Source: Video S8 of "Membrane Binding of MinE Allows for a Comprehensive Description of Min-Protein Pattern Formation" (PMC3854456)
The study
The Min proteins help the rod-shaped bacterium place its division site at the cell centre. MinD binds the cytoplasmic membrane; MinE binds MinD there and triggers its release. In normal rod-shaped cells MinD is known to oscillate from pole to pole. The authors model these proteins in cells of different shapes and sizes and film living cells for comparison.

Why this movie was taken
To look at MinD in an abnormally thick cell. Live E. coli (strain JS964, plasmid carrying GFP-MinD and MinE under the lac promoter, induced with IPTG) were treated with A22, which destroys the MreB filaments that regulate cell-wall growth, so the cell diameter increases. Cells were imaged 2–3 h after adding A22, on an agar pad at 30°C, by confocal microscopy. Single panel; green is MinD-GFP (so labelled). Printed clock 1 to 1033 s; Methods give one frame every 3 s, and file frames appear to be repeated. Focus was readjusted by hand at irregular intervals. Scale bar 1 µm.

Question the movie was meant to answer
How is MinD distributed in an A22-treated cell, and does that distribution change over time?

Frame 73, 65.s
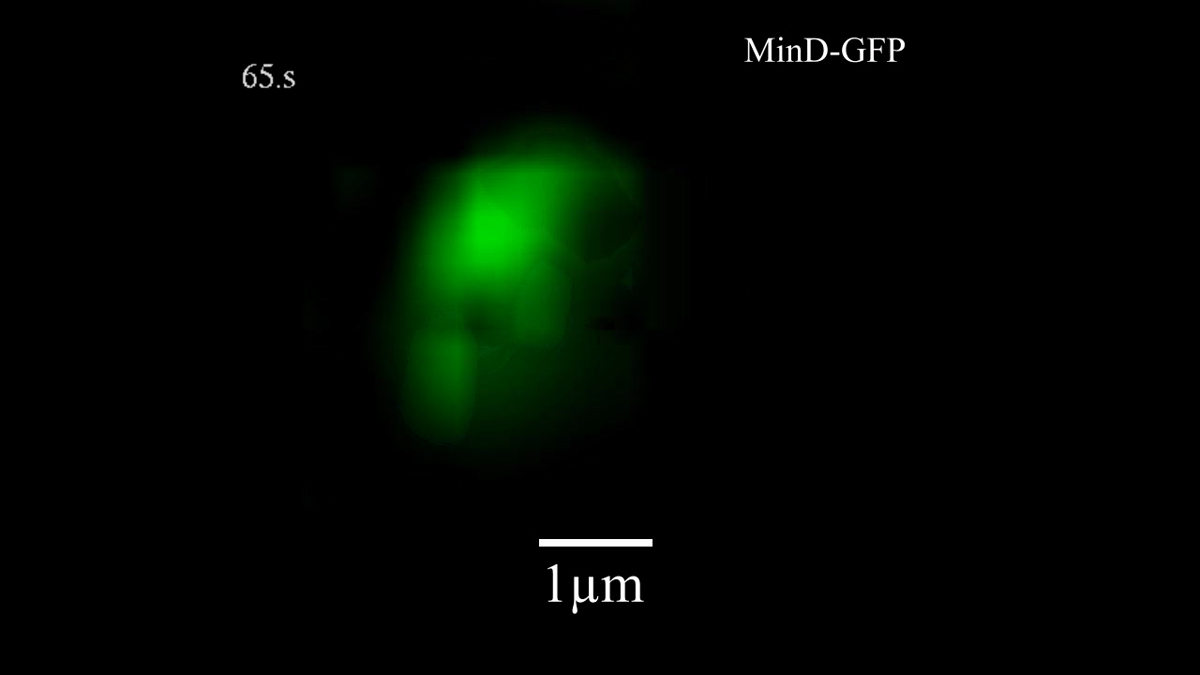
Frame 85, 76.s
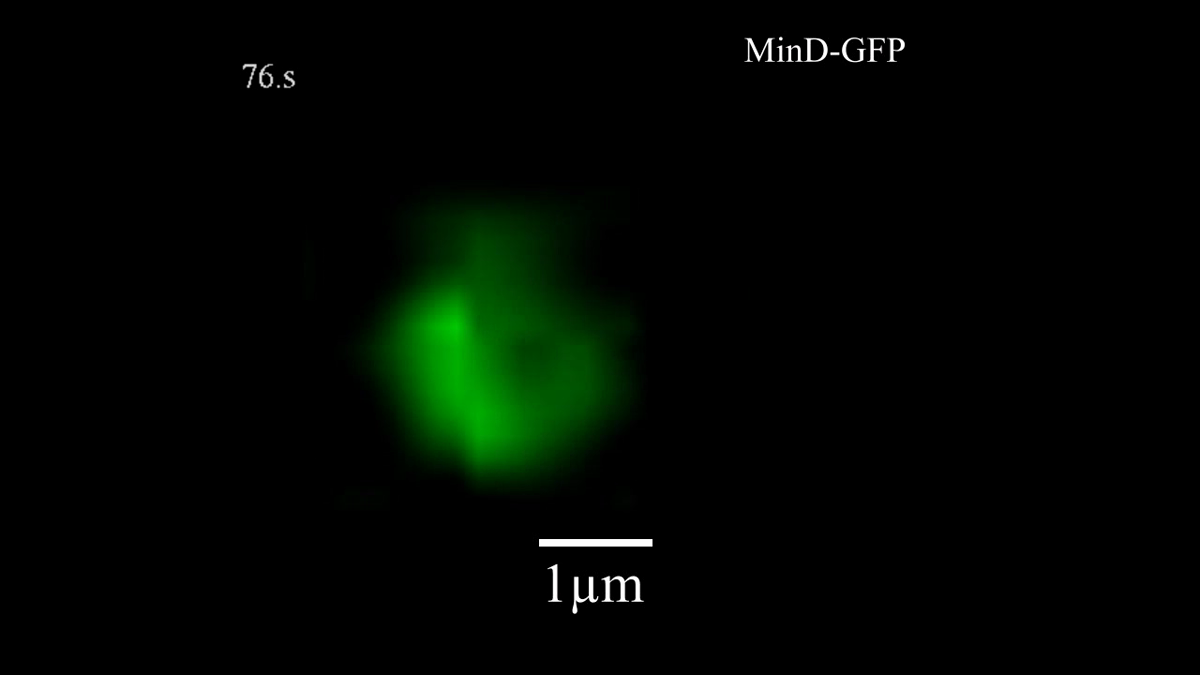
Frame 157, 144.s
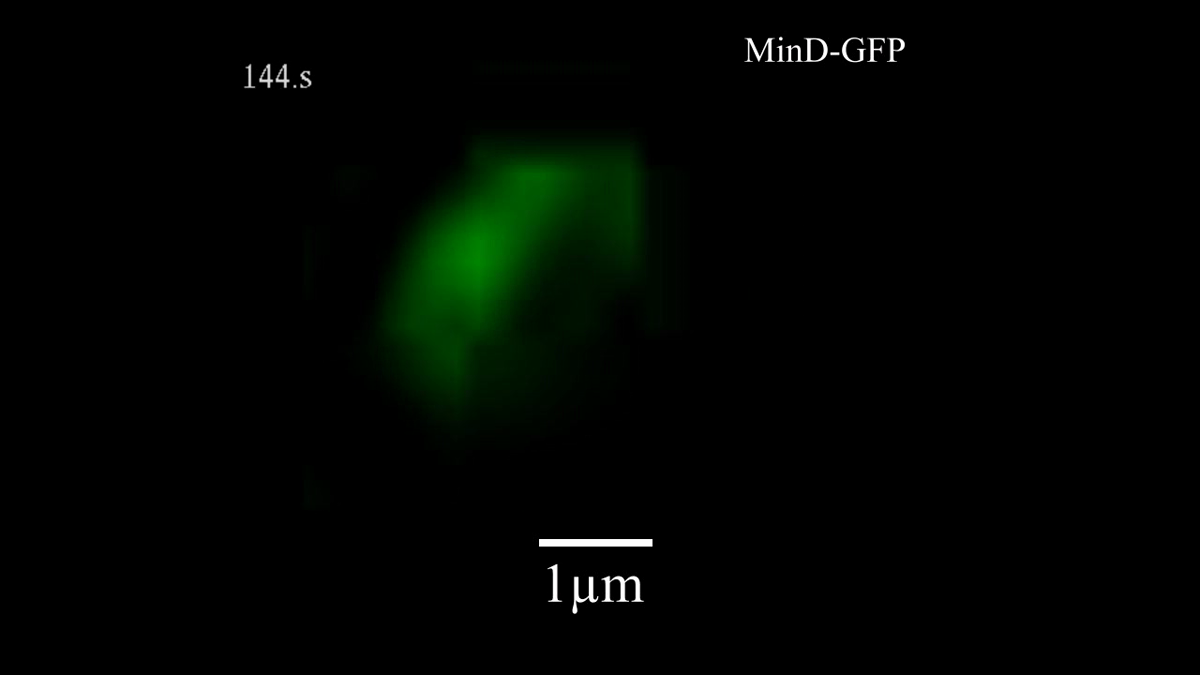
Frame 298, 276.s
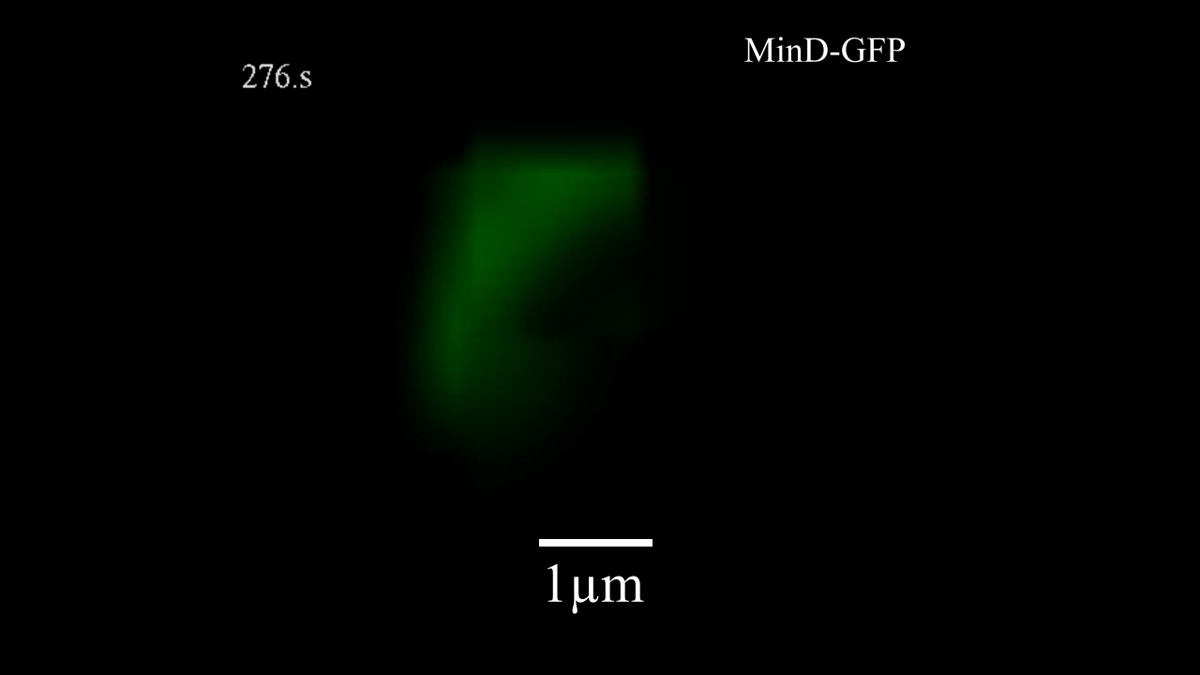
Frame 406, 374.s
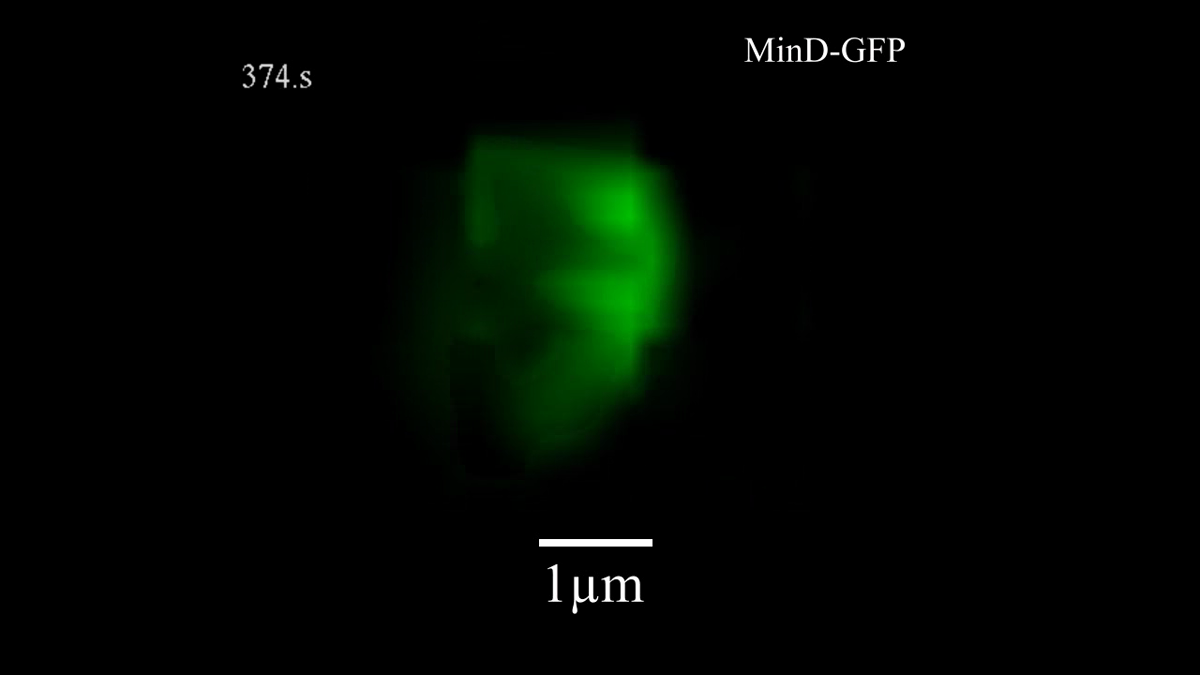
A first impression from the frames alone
All five visible departures from the original end use the same flank, even after a return along that flank. Seen: MinD leaves the original end along the favoured flank near 58-65, 268-276, 445-460, 611-624 and 790-804 s. The notes treat the one-way circulation as a remembered direction. But MinD came back along this flank at 121-144 s, so a remembered sense of travel predicted exit by the other flank near 276 s, and MinD left by the favoured flank again. Returns vary: favoured flank once, far flank three times (the one near 704 s partly dispersed), no clear route once. Inference: departure may be pinned by a fixed local cue, such as slight shape asymmetry, membrane composition or a place where MinE persists. The apparent circulation would then be a fixed exit combined with a variable return. Five of five is suggestive, but successive cycles in one cell are not independent.

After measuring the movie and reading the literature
MinD repeatedly leaves one end along one side
In one drug-thickened E. coli cell, MinD left one end along the same side in five of five departures, one of them weak, but a circulating patch that turned back twice may explain this without any fixed landmark.

The deciding tests cannot be run here: there is one A22 cell, no membrane marker and no change of shape. What follows concerns that cell only.

MinD sits at one end of this thickened cell, slides along a flank, settles at the other end and comes back. I tracked its centroid in the cell's own frame and measured both mid-cell flanks at each of ten crossings. The reader's description holds. Departures from the original end used the left flank in 5 of 5 cases (index -0.74, -0.75, -0.66, -0.53, -0.34), while returns went left once, right three times and by no clear route once. The signs survive every tilt and centreline tried. The fifth departure is weak: signal spans the width in some frames, and the left flank is somewhat brighter even when MinD is parked. Four are firm and one leans left.

The proposed meaning is undecided. It rests on one event: MinD returned along the left flank at about 138 s and left again by the left at 273 s, when total signal was only about 0.53 and 0.43 of maximum, probably through focus. That rules out a spot that never reverses. It does not show a landmark. Of eight scorable visits to an end, 6 were passed through in one sense of circulation and 2 were turn-backs. The turn-backs were consecutive and cancelled. From 273 to 799 s the sequence is one unbroken circulation, which by itself makes every departure from an end use the same flank. The paper's deterministic model, symmetric and without a landmark, does this 6 times out of 6. Its stochastic version passes through in 3 of 4 scorable visits and turns back once, left in and left out at the top, although its top departures go left, right, left.

One measurement goes against my preference: a rough model comparison favours an end-specific exit bias by about 4:1 over circulation with reversals, and by 2.6-4:1 over coin flips. With one cell and arbitrary priors this does not decide. The footprint is slightly skewed, but MinD itself draws it, so it is no independent outline.

The paper says that the spot changes direction in this movie and attributes similar changes in its model to noise. Fig. 7A shows the early left exit and left return without counting sides. Noise-driven changes of direction in round cells, and rotational modes, sustained directions and switching in asymmetric cells, are in print. Only the separate count of exits and returns is left as new. Circulation with occasional reversals is my reading (about 55%), with a local cue possible (about 27%). Both are inferences; the side of each crossing is what is seen.

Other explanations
1. Fixed local or shape cue at the original end, with a variable return (about 27%). For: 5/5 left, including after the left-side return. Marginal likelihoods under uniform priors: end-specific exit bias 0.0083, persistence 0.0020, fair coins 0.0020; dropping the weak 799 s departure gives 3.4:1 over persistence and 2.6:1 over fair coins; counting 904 s as left gives 4.7:1 and 2.8:1. Against: one cell, one discriminating event (273 s), and that event is dim. The apparent outline is slightly skewed (best mirror mismatch 7.5-10%, 180-degree mismatch 6-8%), but it is drawn by MinD itself, so it cannot independently prove a shape cue. Curvature at the shoulders, lipid and MinE were not measured.
2. Independent random choice (about 10%). Chance of 5/5 on either side is 2 x 0.5^5 = 0.06; against: it does not explain the run of alternating flanks after 273 s. For: persistence is not statistically better than fair coins in a check.
3. View or focus artefact (about 8%): a thin confocal section and manual refocusing may hide part of the path on the upper or lower membrane. For: the two lowest-signal crossings are the 141 and 273 s ones. Against: the left bias also holds at 69, 454 and 621 s at 0.81-0.93 of maximum total signal, and right-flank returns are readily seen by the same measure, one of them (701 s) at 0.55.

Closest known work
Nearest: PMC3854456 (source, opened): same cell, reports reversals and attributes similar ones to noise in its model. What is left as new is only the count: exits from one end 5/5 left, returns left 1, right 3, unclear 1.
PMC1484588 (Fange and Elf, opened at passages): stochastic model of spherical cells gives changes in oscillation direction and rotational gliding from noise; no fixed exit side in the passages read.
PMC4923923 (Wu et al. 2016, opened at passages): sculpted cells show rotational and other modes, established directions are sustained, stochastic switching occurs in asymmetric low-aspect cells, and shape and lipid asymmetries are discussed as biases; patterns tolerate asymmetry. No exit-versus-return scoring in the passages read.
PMC4601790 (opened at passages): flattened cells; asymmetry is not required for irregular oscillation.
PMC6117030 (opened at passages): rotating waves in square and branched geometries, clockwise or counter-clockwise in the branched case.
Not opened: the rodA and delta-mreB studies cited by the source as refs 52 and 53; the source says that the second reports MinD spots moving around the circumference.

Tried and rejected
Axis-tilt or off-centre scoring as the cause of the 5/5: rejected, index signs hold over 15 frames of reference. Strict, never-reversing memory of direction: rejected by the 138 s left return followed by the 273 s left exit. Shape test from the footprint: inconclusive, as it is circular. A first S9 lateral measurement clipped part of the cell and was replaced by a check. My first draft placed the stochastic-model turn-back at the bottom end; the crossing order in a check puts it at the top, and this is corrected. Micron values in checks used the label width, not the bar; the bar is 113 px, giving an apparent footprint of about 3.5 x 2.4 um. First run failed for memory.

